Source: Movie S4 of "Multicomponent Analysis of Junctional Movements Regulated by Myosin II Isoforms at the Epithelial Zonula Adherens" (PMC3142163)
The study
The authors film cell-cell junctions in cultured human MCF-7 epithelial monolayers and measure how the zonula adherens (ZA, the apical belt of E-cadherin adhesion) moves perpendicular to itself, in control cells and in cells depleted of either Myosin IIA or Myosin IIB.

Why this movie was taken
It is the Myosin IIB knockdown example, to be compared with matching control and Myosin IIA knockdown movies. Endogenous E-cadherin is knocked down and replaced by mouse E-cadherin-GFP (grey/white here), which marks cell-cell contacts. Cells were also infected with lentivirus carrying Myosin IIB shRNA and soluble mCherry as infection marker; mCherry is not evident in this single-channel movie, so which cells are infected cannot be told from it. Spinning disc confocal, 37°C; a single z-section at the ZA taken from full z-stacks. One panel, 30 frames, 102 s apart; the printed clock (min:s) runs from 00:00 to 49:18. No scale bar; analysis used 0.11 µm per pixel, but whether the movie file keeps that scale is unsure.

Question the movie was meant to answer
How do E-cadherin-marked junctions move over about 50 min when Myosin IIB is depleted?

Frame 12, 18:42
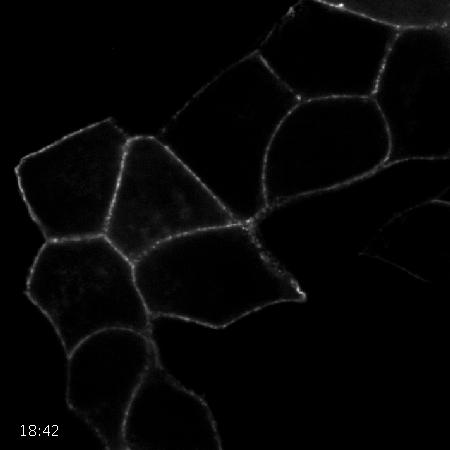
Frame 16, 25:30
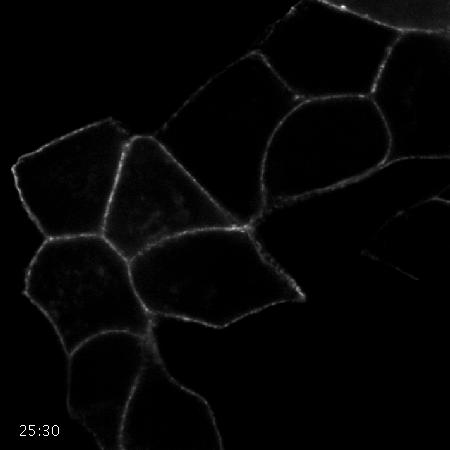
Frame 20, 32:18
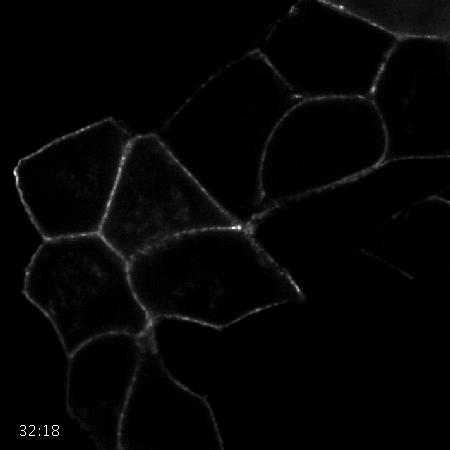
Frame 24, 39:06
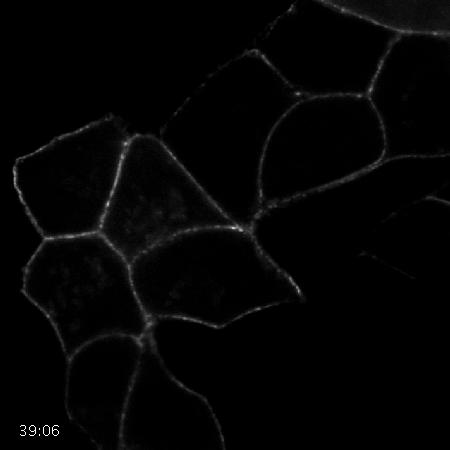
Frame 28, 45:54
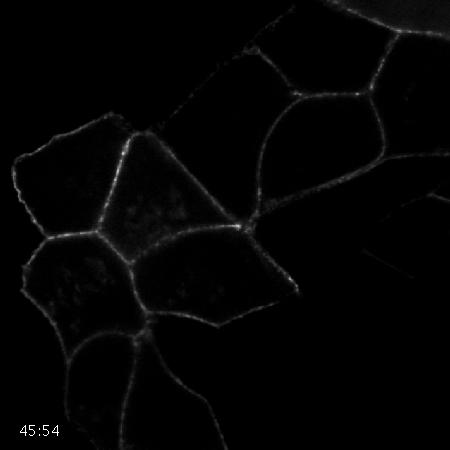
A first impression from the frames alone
E-cadherin becomes end-weighted on two contacts of the same cell, at the ends away from the group's interior vertices. Seen: early on, both contacts carry E-cadherin-GFP fairly evenly. The contact between the central cells then develops a compact bright streak at the bridge vertex (clear from about frames 14-20, weaker near frame 27, strong again by frame 30), while its opposite end becomes broad and patchy. In the last third, the contact with the upper-left cell also looks brighter in its upper half than toward the interior vertex. Inference: cadherin may be carried by cortical flow, or selectively stabilised, toward ends that meet the very dim neighbours, where pull from outside the bright group may concentrate. Because two contacts of one cell polarise in the same outward sense, a cell-scale pattern is possible. Known: cortical flow and tension can cluster and stabilise E-cadherin. Tilting membrane could produce the diffuse ends, and bleaching alone cannot produce the local gain at the bridge end.

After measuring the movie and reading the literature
One cell contact brightens unevenly, like many others
One of the two contacts does become relatively brighter at one end, but 6 of 16 other contacts in three films shift at least as much, the second contact shows almost no shift in total signal, and nothing was seen flowing to the bright ends, so a cell-wide outward sorting of E-cadherin is not supported and the cause in the one contact is untested.

The test that would settle this, summing the field over its height, cannot be run: only one optical section was published. My substitute, comparing section and z-projection in the control field, came out mixed: the change in asymmetry shrank in 2 of 6 contacts, stayed in 2, and grew or reversed in 2. I therefore do not claim that focus explains the pattern in general.

What is seen. Contacts between these MCF-7 cells carry E-cadherin-GFP. The first reader saw two contacts of one cell become brighter at their outer ends. In total signal, 1 of 2 does. The mid contact's asymmetry rises from 0.06 to 0.24, because its inner half loses 62% and its outer half 45%. The sign survives changes of endpoints and window, but a wide window halves the size. Its bridge tip keeps its raw brightness while the rest of the contact falls by more than half. This is relative: the spot is bright by frames 3-6, dims and returns twice, and ends near where it began. The contact was uneven in peak from the start.

The upper-left contact changes by only 0.04 in total signal. Its peak rises at the outer end in about the last five frames while its inner end blurs.

Shifts of this size are common. Of 16 other hand-chosen contacts in three films, 6 change at least as much as the mid contact in total signal and 7 in peak, including control and Myosin IIA knockdown contacts. No flow of features was found in either contact, though flow slower than about 0.9 pixels per frame would escape.

What is untested. For the mid contact, a change of section height or tilt and a real loss or retention of cadherin are about equally likely. A broad, patchy inner end favours the first. The lack of further broadening, and a fall in width-integrated signal that tilt alone should not give, count against it. My width correlations are also partly built in, because width was computed from peak. Force, selective stabilisation and Myosin IIB dependence were not measured.

The source paper mentions lateral motions of E-cadherin concentrations and belt fragmentation without measuring either along contacts. Figure 3C shows these very contacts without comment, and Figure 2B marks dim neighbours as transduced too. Fluctuating vertex E-cadherin in fly embryos and uneven cadherin along single junctions in frog embryos are the nearest known results. What remains new is one unexplained vertex; a cell-scale outward polarity is not supported.

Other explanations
1. Section height or tilt explains the set: coupling of peak AI with width ratio at r ≥ 0.6 in 8 of 18 contacts, but integrated AI at r ≥ 0.5 in only 3 of 18; projection test 2 of 6. Possible for A (about 40%), not shown.

2. Local retention of E-cadherin at the bridge vertex and/or real loss from A's inner end (about 40% for A). For: tip keeps raw brightness; spot is about twice the sum of adjoining lines in f17-22; A's total falls to 0.46, the lowest of 8 contacts in this film (range of others 0.50-1.02). Against: bright tip already in f3-6, no net gain; folded membrane at a multicellular vertex would look the same; n = 1 vertex.

3. Cortical flow outward (about 5%): no net shift in 2 of 2 contacts, but flow under about 0.9 px/frame is not excluded.

4. Cell-scale pattern set by pull from dim neighbours outside the group (about 3%): 1 of 2 contacts changes in total signal. Fig. 2B puts asterisks on the dim neighbouring cell at the upper right too, so low GFP does not mark an uninfected outside. Force was not measured.

5. Bleaching or display scaling: cannot create a difference within one contact; it does turn steady tip brightness into an apparent gain.

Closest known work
Nearest opened: PMC6037471 (keyword passages read), Drosophila germband: E-cadherin enriched at tricellular vertices, fluctuating in time, reduced when Myosin II is perturbed. Same: a bright, fluctuating E-cadherin spot at a vertex. Differs: embryo, intercalation, many vertices, a membrane control. Left as new here: only a single multicellular vertex in a Myosin IIB knockdown MCF-7 field, with cause untested.

PMC8205493 (keyword passages read), Xenopus: cadherin clustering and mechanics differ along single junctions. Same: uneven cadherin along one contact. Differs: C-cadherin, shortening junctions, replicated.

PMC3142163 (source, read): same cells; lateral motions and fragmentation mentioned only.

PMC5362241 (not opened; title and abstract opening): model of cortical advection and RhoA zones; bears on the flow idea.

PMC6756789 (not opened): myosin II isoforms in junction assembly; background.

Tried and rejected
- My first conclusion, 'mostly an optical-section effect': narrowed. Projection test shrank the integrated change in 2 of 6 contacts only, and width coupling in integrated signal held in 3 of 18.
- Width as the cause for A over time: not supported (r = 0.12; log width ratio −0.06). The width-peak correlations (pooled r = −0.64 in A, −0.71 in B) are partly built in, as width = integrated/peak.
- Flow: no net axial shift in A or B with injected-motion checks; the diagonal contact, checked without injection, also showed none.
- Overlap of two lines as the whole cause of the streak: rejected.
- Bleaching alone: rejected for a within-contact difference.
- Dim neighbours as uninfected cells: contradicted by Fig. 2B asterisks.

